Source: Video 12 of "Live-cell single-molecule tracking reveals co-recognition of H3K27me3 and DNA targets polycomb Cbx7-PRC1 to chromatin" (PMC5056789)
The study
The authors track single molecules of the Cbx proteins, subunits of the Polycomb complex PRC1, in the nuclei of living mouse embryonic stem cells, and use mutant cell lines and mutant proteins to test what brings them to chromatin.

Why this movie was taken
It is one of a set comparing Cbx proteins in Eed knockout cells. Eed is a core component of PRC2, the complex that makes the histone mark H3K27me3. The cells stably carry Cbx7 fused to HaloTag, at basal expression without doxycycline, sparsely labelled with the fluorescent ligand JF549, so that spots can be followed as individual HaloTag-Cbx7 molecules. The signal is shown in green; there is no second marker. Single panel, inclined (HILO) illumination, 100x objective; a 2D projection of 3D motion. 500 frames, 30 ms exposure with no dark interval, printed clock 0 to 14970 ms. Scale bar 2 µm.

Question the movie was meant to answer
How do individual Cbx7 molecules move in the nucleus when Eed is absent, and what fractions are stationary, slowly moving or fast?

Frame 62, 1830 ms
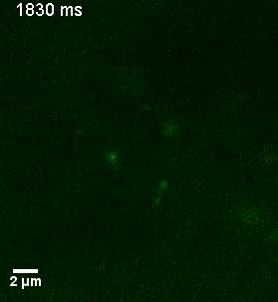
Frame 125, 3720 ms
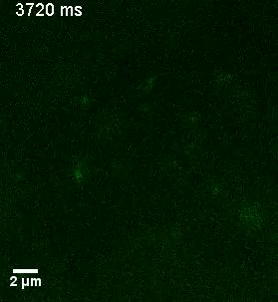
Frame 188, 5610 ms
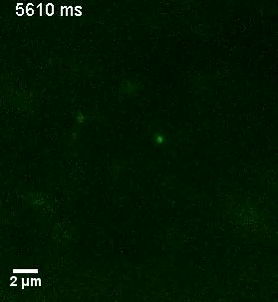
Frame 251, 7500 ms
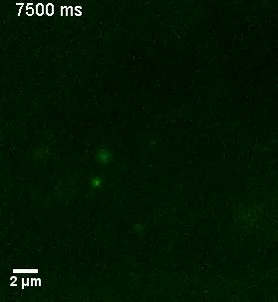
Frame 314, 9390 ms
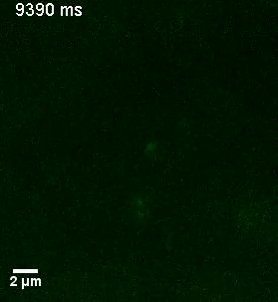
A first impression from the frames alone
A slowly hopping Cbx7 molecule seems to advance along one narrow line, then turn back. Seen: in the sampled exposures (4680, 5130, 5550/5610, 5970, 6390 ms) this molecule moves about 2.2 µm in total toward the lower side of the nucleus. Its sideways scatter is only about 0.5 µm and every sampled advance has the same direction. By 6840 ms it has returned about 1.2 µm along the same line. The notes describe creep, dwells and two jumps of 0.6-0.9 µm, but not that these share an axis. Inference: the molecule may explore an elongated structure, such as an extended chromatin domain, a nucleolar or lamina edge, or a chain of neighbouring sites with release and rebinding. The early creep, about 0.9 µm in about a second, is more than I would expect from ordinary movement of a chromatin locus. Six or so positions can look linear by chance, and a swap of molecules at a jump is possible.

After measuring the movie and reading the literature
Molecule's straight-line path fits ordinary slow wandering
One Polycomb Cbx7 molecule (or two joined in error) really did trace a long, narrow path down the nucleus and part of the way back, but it moves at the speed of the slow-diffusing molecules the authors already describe, and one track picked for its straightness cannot show that it followed a structure.

First, what could not be tested: one track in one cell was selected because it looked straight, there is no nucleolar, DNA or lamina marker, and too few neighbouring spots exist to rule out local nuclear motion. One count also goes against my reading: 3 of 8 mobile tracks are elongated at p<0.05 in 6-frame bins, where 0.4 are expected. Selecting by spread, and linking errors, can inflate it.

The line itself is in the pixels. Fitted in each exposure, the spot covers 2.2 µm from 4680 to 6390 ms and returns about 1.25 µm by 6840 ms. Its bright part, frames 168-228, fills 1.94 by 0.55 µm. Stage drift is excluded: the rest of the image shifts by at most 1.2 px while the spot moves about 25 px, and an imposed shift was detected.

The track is less simple than the stills suggest. It reverses by about 0.4 µm at frames 181-186 and 193-198. Its first and last sampled positions belong to a spot about a third as bright or less. Two single-frame jumps of 0.88 and 0.61 µm coincide with brightness changes. At the first, the old site empties as the new one fills, which favours one molecule, but a swap is not excluded.

Is the line more than chance? With randomised step directions p is 0.07 per frame and 0.02 to 0.002 in coarse bins; Brownian simulations match it in about 1-2% of tracks. Yet two of three segments are no more elongated than chance, deleting the jumps lowers the ratio from 4.9 to 1.5, and forward persistence, p 0.011 in the last segment, is p 0.80 over the whole bright track. Of 65 tracks in five movies 2 pass in 3-frame bins, as chance predicts; of 54 long enough, 5 pass in 6-frame bins against 2.7 expected. No repeat was verified by eye.

The molecule's D, 0.31 µm²/s or 0.15 without jumps, matches the paper's intermediate Cbx7 population in Eed knockout cells, 0.26±0.22, and not the bound value, 0.032. The reader is right that it moves too much for a chromatin locus, but the paper already names and plots this class, assuming isotropic motion. Nuclear anisotropy in the nearest other paper opened concerns backward turning, not motion along an axis.

I conclude: ordinary slow diffusion with two jumps or swaps, about 70%. A guiding structure, about 10%, is untested.

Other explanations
1. Two or more molecules joined at a jump (about 0.35 that at least one swap occurred; overlaps with the best explanation). For: brightness changes at both jumps, and 0.88 µm is far beyond the molecule's own steps. Against: the old site empties in the same frame as the new site fills, which a swap would need by coincidence; the second spot near 202-206 is on the other side of the molecule, 0.8-1.5 µm away; brightness also varies with depth. A brief fast-diffusing interval (D about 1.6 µm²/s) could give such a jump.
2. Real guided exploration along an elongated structure such as a nucleolar or lamina edge (about 0.12). For: short-axis SD only 0.11 µm, coarse p values, 3 of 8 mobile tracks. Against: segments mostly fail alone, jumps carry the ratio, no verified repeat, no marker.
3. Rotation or movement of the nucleus carrying a bound molecule (about 0.08). For: smooth drift at 168-181 and 214-228. Against: haze and background do not shift, though the haze may lie outside this nucleus. Not properly testable: only 7 and 11 links from other spots.
4. Stage drift: excluded.
5. Ordinary motion of a chromatin locus: unlikely; long-axis SD 0.52 µm against 0.04-0.15 µm in the 22 of 24 H2A tracks listed for Video 1.

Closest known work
PMC5056789 (source, opened): nearest. Same protein and cells; reports the slow-diffusing class this molecule belongs to. Track shape is not reported.
PMC10575952 (opened, passages): nuclear factors show anisotropic diffusion, but that means backward turning angles (compact search), not movement along one axis; its introduction cites Cbx2 as guided exploration.
PMC9225503 (opened, passages): coherent RNA Pol II movement over about 1 µm by optical flow, not single molecules.
PMC4095940 (abstract only): local against global exploration by c-Myc and P-TEFb.
PMC6957317 (abstract only): MeCP2 diffusion slowed by AT-hook contacts, a possible parallel.
Left as new: only the elongated shape of one track, not established as more than chance.

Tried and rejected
A greedy 12-px tracker jumped to other molecules and was discarded. Block haze fits were too noisy and were replaced by masked correlation. A first background correlation gave shifts up to 12 px because it contained the focal spot; masking removed them. Video 6 track 266-329 resembled a repeat in numbers but not by eye. Concerted motion of neighbours could not be tested. My first reading that the last segment's persistence was the best hint is weakened: over the whole bright track p is 0.80. My first distance for the nearby second spot (5-10 px) was wrong; it is 0.8-1.5 µm.

